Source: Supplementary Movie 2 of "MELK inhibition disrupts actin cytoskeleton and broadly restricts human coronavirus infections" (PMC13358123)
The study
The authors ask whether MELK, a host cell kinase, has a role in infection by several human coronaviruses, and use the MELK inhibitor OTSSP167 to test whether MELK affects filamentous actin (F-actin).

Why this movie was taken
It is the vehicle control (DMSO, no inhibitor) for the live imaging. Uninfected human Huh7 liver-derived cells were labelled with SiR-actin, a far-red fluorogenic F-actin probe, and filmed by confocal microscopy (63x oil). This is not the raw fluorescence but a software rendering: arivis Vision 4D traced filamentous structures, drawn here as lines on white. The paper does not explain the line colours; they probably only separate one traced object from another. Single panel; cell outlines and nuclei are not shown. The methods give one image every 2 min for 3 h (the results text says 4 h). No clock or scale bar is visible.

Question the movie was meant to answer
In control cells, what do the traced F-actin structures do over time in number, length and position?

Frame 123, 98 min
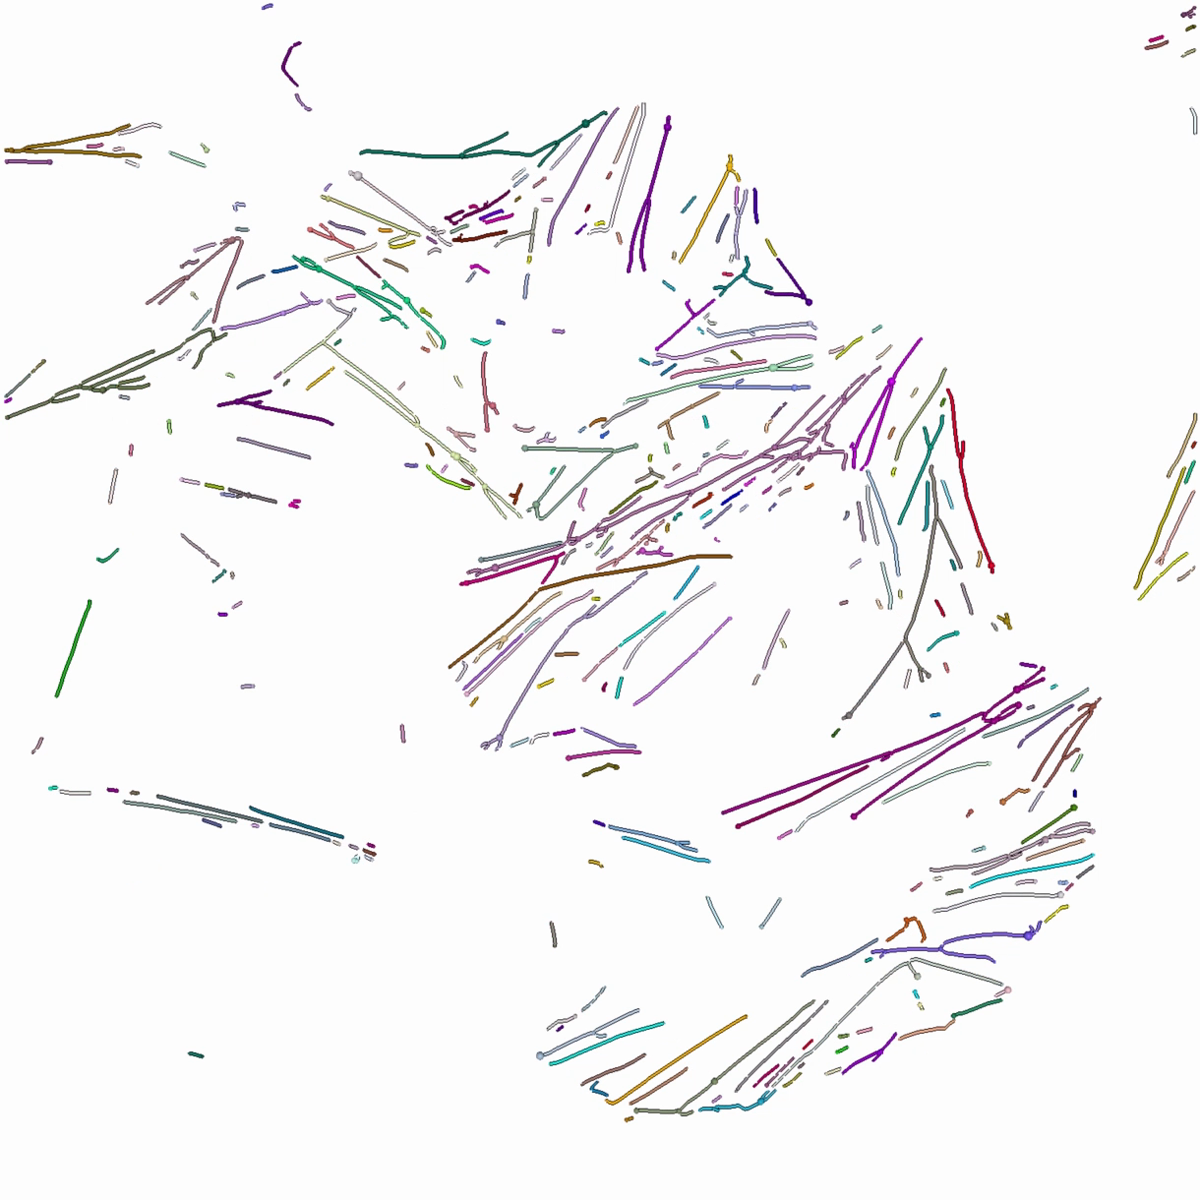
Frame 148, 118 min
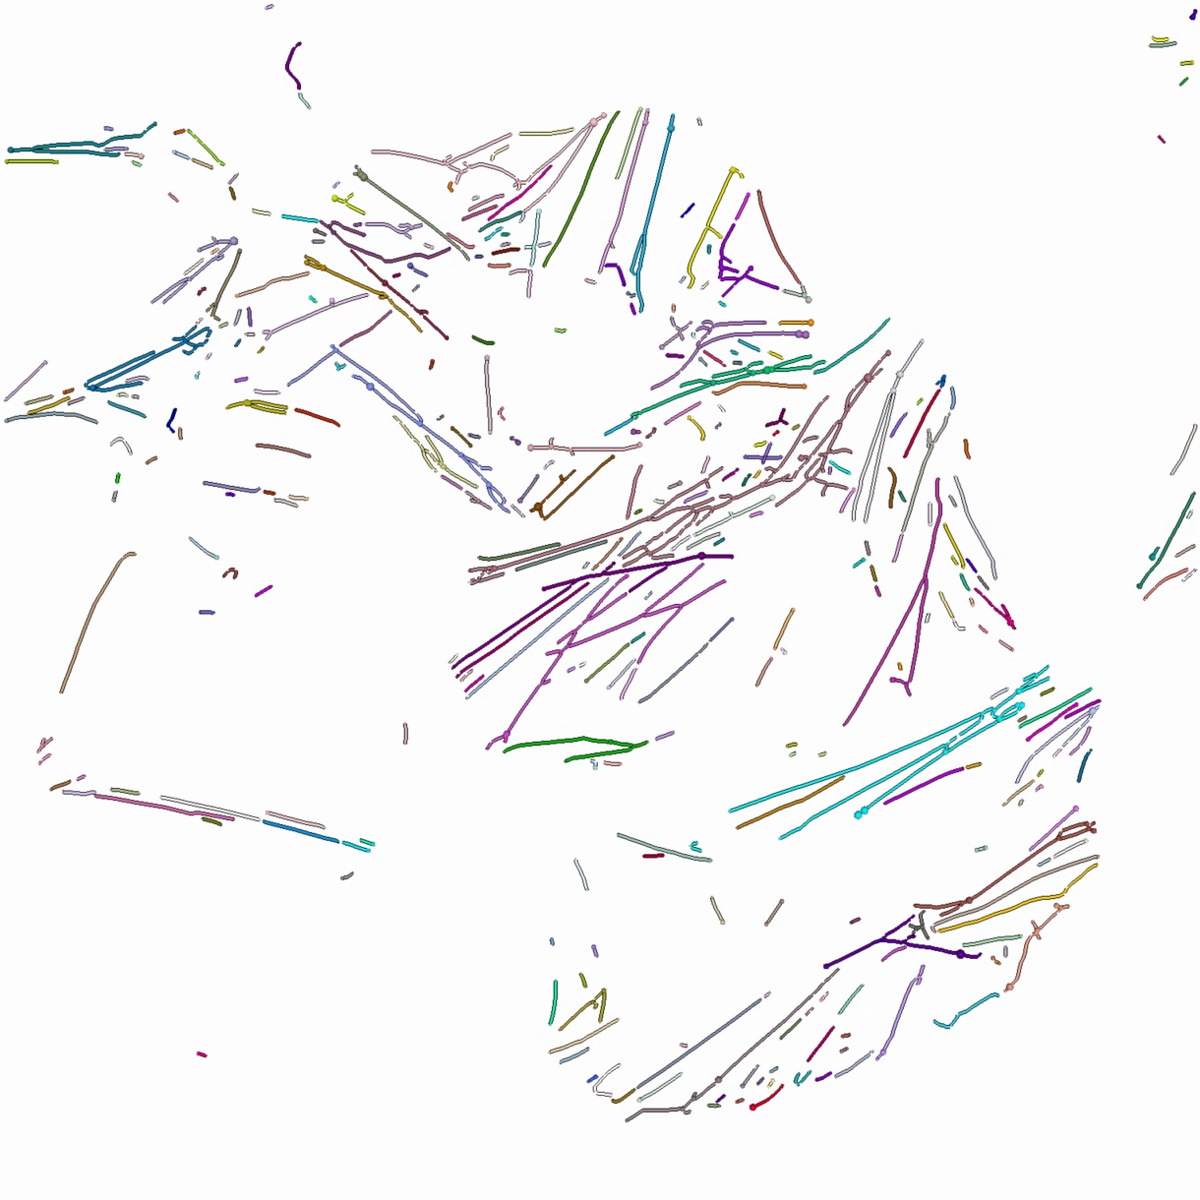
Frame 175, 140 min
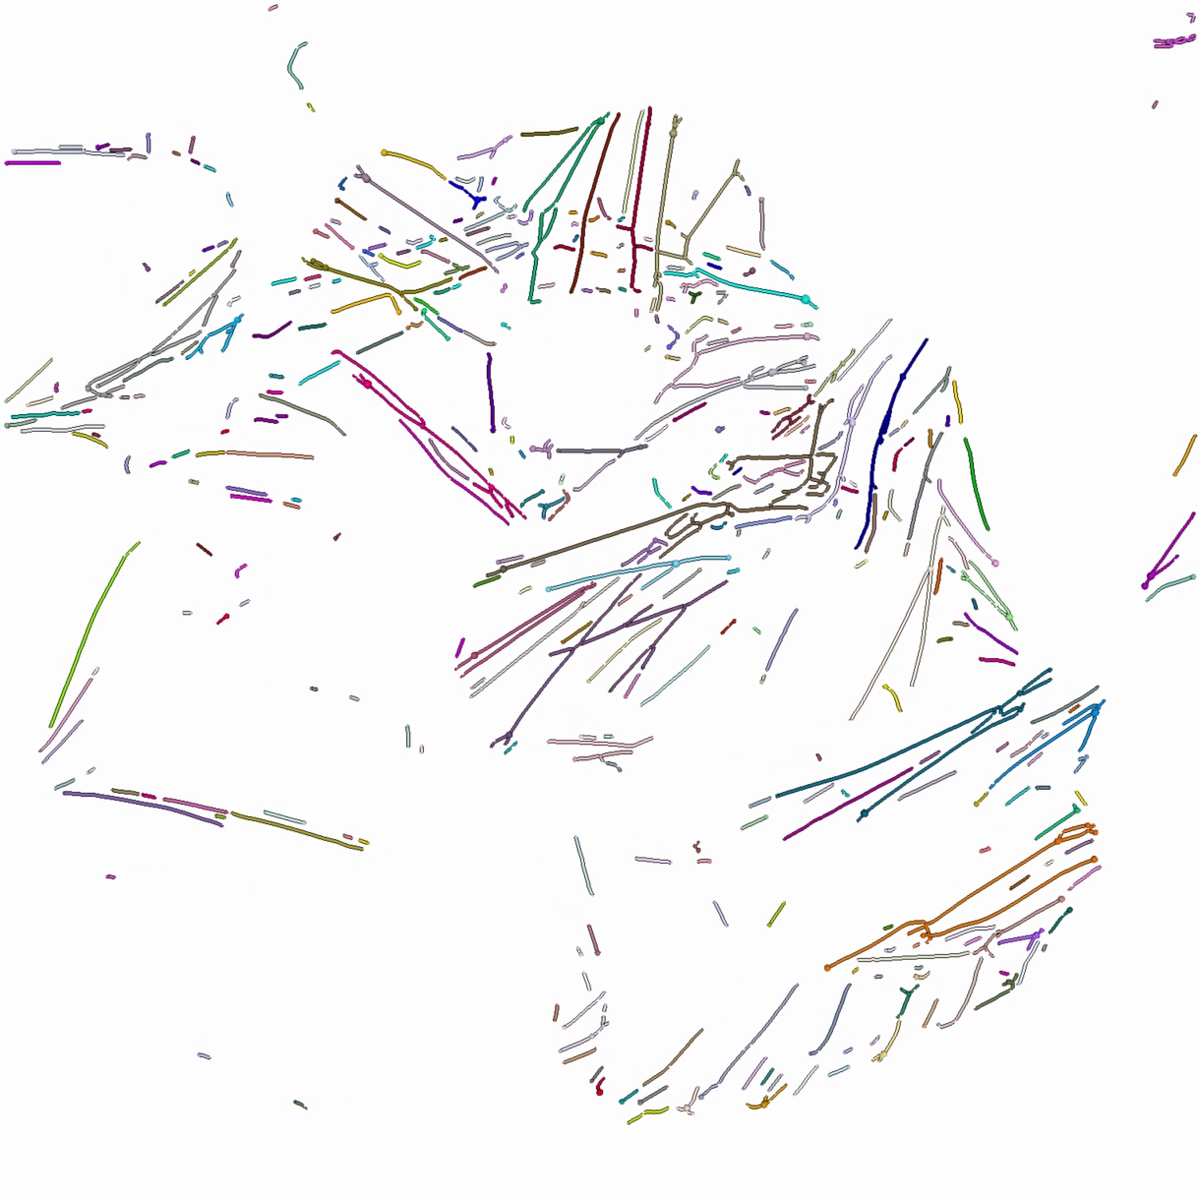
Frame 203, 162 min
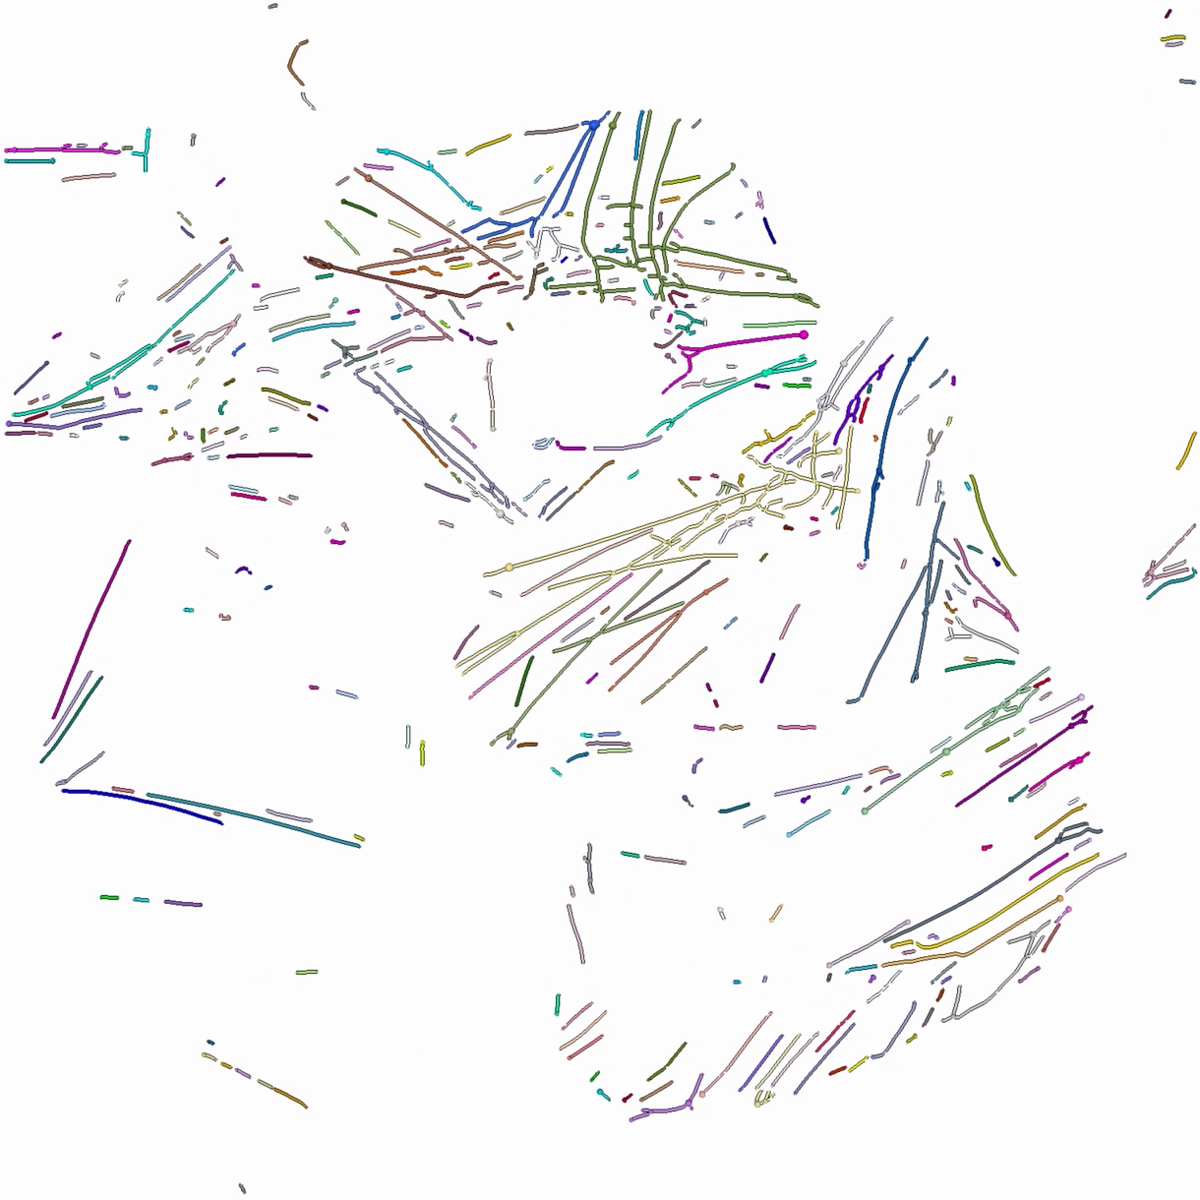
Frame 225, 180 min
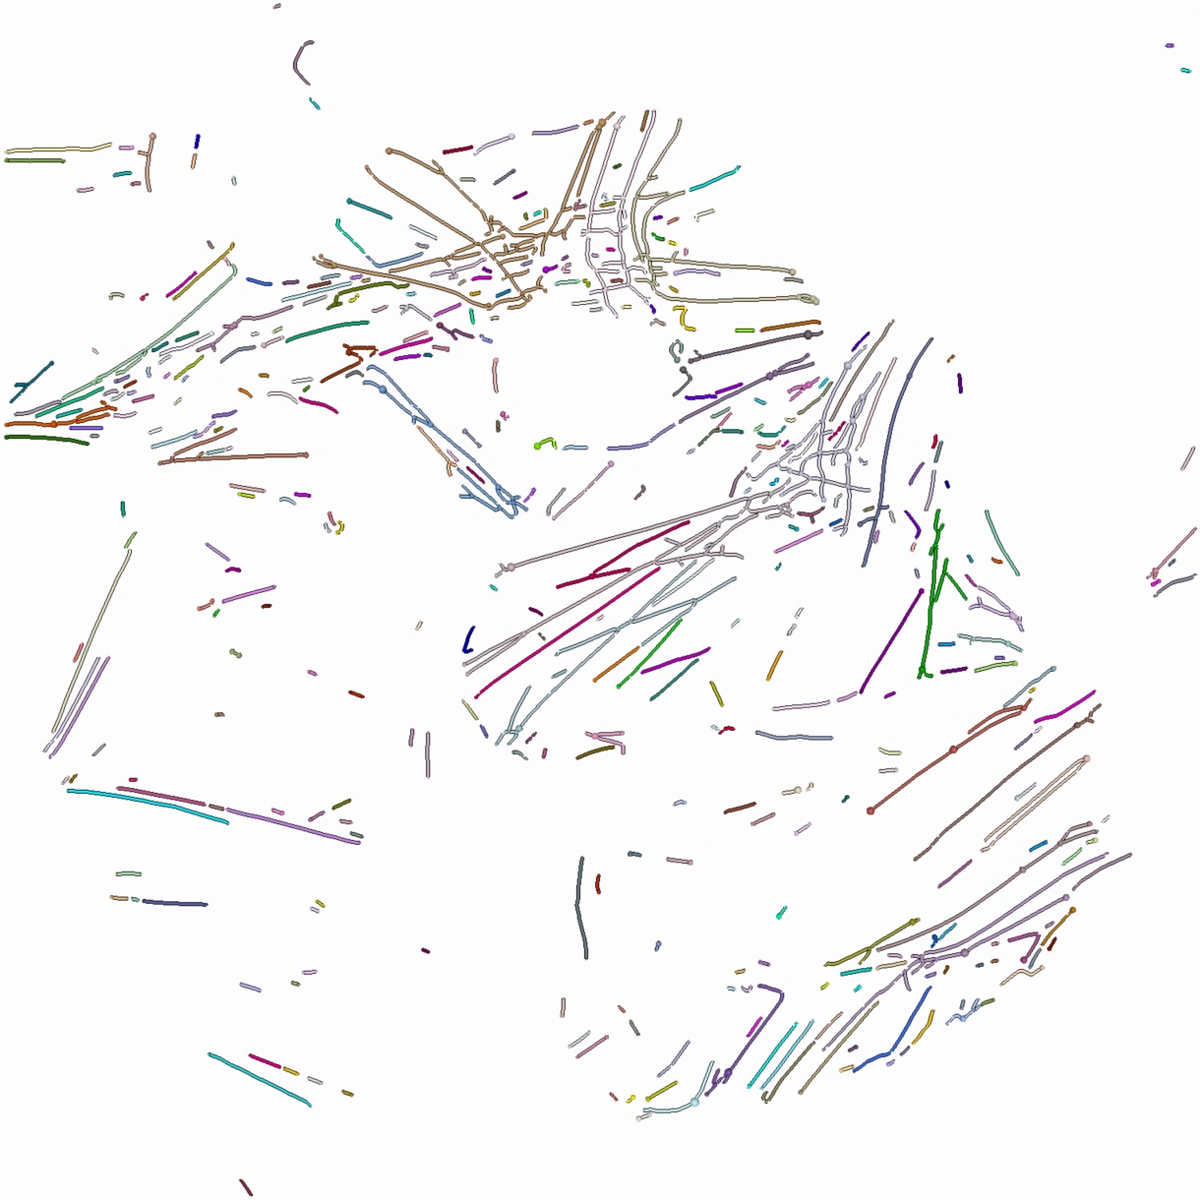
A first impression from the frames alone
A pivoting upright bundle and transverse strands merge into one smooth bundle turning the corner. Seen: from about 159 min, bundles descending from the top margin curve without a visible break into strands running to the right margin. By 170-180 min they form nested smooth bends linking two sets of outer ends. Established: in U2OS cells, dorsal fibres and transverse arcs can combine into contractile bundles anchored at both ends. Inference: this cell may be rebuilding edge-to-edge cables from the parts that replaced the old edge bundles, so bundle architecture would cycle rather than change one way.

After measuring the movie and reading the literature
A travelling actin bend meets neighbouring bundles
In one untreated human liver-derived cell, an actin bundle that was already bent moved inward for about an hour until it lay against the upright bundles beside it, giving a nest of bent bundles that grew deeper rather than straightening into an edge cable; whether they truly joined was not tested.

Three limits come first. The full sequence was seen once, in one cell. Physical joining was not tested: there is one optical plane, no adhesion or myosin marker and no laser cut. And one measurement of continuity turned against the fusion reading.

What is seen is solid. Raw SiR-actin images of the same cell show nested smooth bends from the top margin to the right margin at 168-180 min, so the tracer did not invent them. But they did not start at 159 min. By about 112-116 min a different bend already linked the right-hand end to an outer end at the upper right. Its vertex travelled inward at 0.15 um/min. The trace joins the nearest upright to the right-hand end in 0 of 27 sampled frames before about 139 min and in 22 of 26 afterwards. That upright had leaned right, then moved back left.

Several results count against a simple merger. The weakest link in the raw image strengthens to 144 min, then falls back into the range of a never-joined control pair by 180 min. The upright turns back while the traced vertex is still about 2 um away, so contact may not be the cause. Nested lines remain separately visible at the end. The arm to the upper-right end dims threefold while the right arm stays bright, as expected if a central arm is lost, but the outer part of the supposedly joined upright dims as well.

Nor does the bundle become an edge cable. Its depth from the line between its ends grows from 10.0 to 13.3 um over 140-180 min. In the neighbouring cell, one of two bent links came apart and one remained as a thin hook. Cycling of bundle architecture is therefore not supported.

The best account, about 65%, is known network maturation: radial bundles and arcs move inward and stack. PMC4714978 describes this in U2OS cells, with fusion, selection of terminal ends and loss of central fibres; the review PMC3718327 says dorsal fibres can fuse with arcs or each other. Side-by-side packing without joining is the main rival, about 25%.

The paper does not describe the event. Fig. 4d jumps from 60 to 180 min and Fig. 4e plots totals; Supplementary Fig. 7 shows other experiments. A curved band is also present at time zero in the inhibitor movie.

What is left as new is small: an existing bend that moves in and lies along its neighbours, seen once. Z-stacks with paxillin and myosin II, and cuts before and after contact, would settle it.

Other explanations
(a) Bundles lie side by side or cross without joining, ~25%. For: single confocal plane, saturated node, bottleneck back in control range at 180 min, separate nested lines still visible at 180 min. Against: continuous-looking bends and shared motion; but a common flow would give shared motion too.
(b) Tracing artefact, <3%: the bends are in raw images.
(c) Edge cable being rebuilt (first reader's cycling), ~5%. Against: chord distance 10.0 to 13.3 um over 140-180 min; in the neighbour cell 1 of 2 bent links came apart.
(d) Part of the bent bundle descends from the old right-hand edge bundle, whose inner branch moved inward at 60-112 min (by eye). Compatible with the main account.
(e) Probe effect: jasplakinolide-based probes can alter actin dynamics (PMC12684325, abstract only). No unlabelled control; cannot be excluded.
(f) Stage drift: registration test failed. The right-hand ends stay near x~806 while the vertex moves ~60 px, which argues against it as the cause.

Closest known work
Nearest opened: PMC4714978 (Tojkander 2015, U2OS). Same: dorsal fibres and arcs form an inward-flowing network, arcs fuse at connection points, terminal adhesions are selected, central perpendicular dorsal fibres disassemble with cofilin-1. It also reports abnormally long dorsal fibres bending or fusing with each other under Rif-TN. Differs: no markers here, Huh7 cell, bend deepens instead of straightening, and a joined arm dims too.
PMC3718327 (opened; review): ventral fibres form by fusion of dorsal fibres with arcs, or of two dorsal fibres.
PMC7877910 (abstract only): stress fibres made from cortex without precursors; differs.
PMC5478281 (abstract only): zippering of axon shafts; similar geometry, other system.
Hotulainen and Lappalainen 2006: not available.
Left as new: only the detail that an existing bend travels in and lies along a neighbour, n=1.

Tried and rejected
Forced-path intensity profile: waypoints missed the ridge; not used. Raw-to-rendering registration crashed; alignment judged by matching coordinates. Drift registration gave implausible shifts. Minimum-cost paths before ~136 min wander through meshwork, so the earlier 8.6 um starting depth at 124 min was dropped in favour of 10.0 um at 140 min. Claim that the bottleneck proves lasting continuity: withdrawn, since it returns to control range. Claim that the vertex's arrival reversed the upright: withdrawn. Claim that the neighbour's bent links all dissolved: narrowed to 1 of 2. Selective loss of the middle arm: measured, and narrowed because the upright's outer part dims too. Control-only feature: rejected, curved band in the OTSSP167 movie at 0 min. Trace colour was not used as evidence across time.

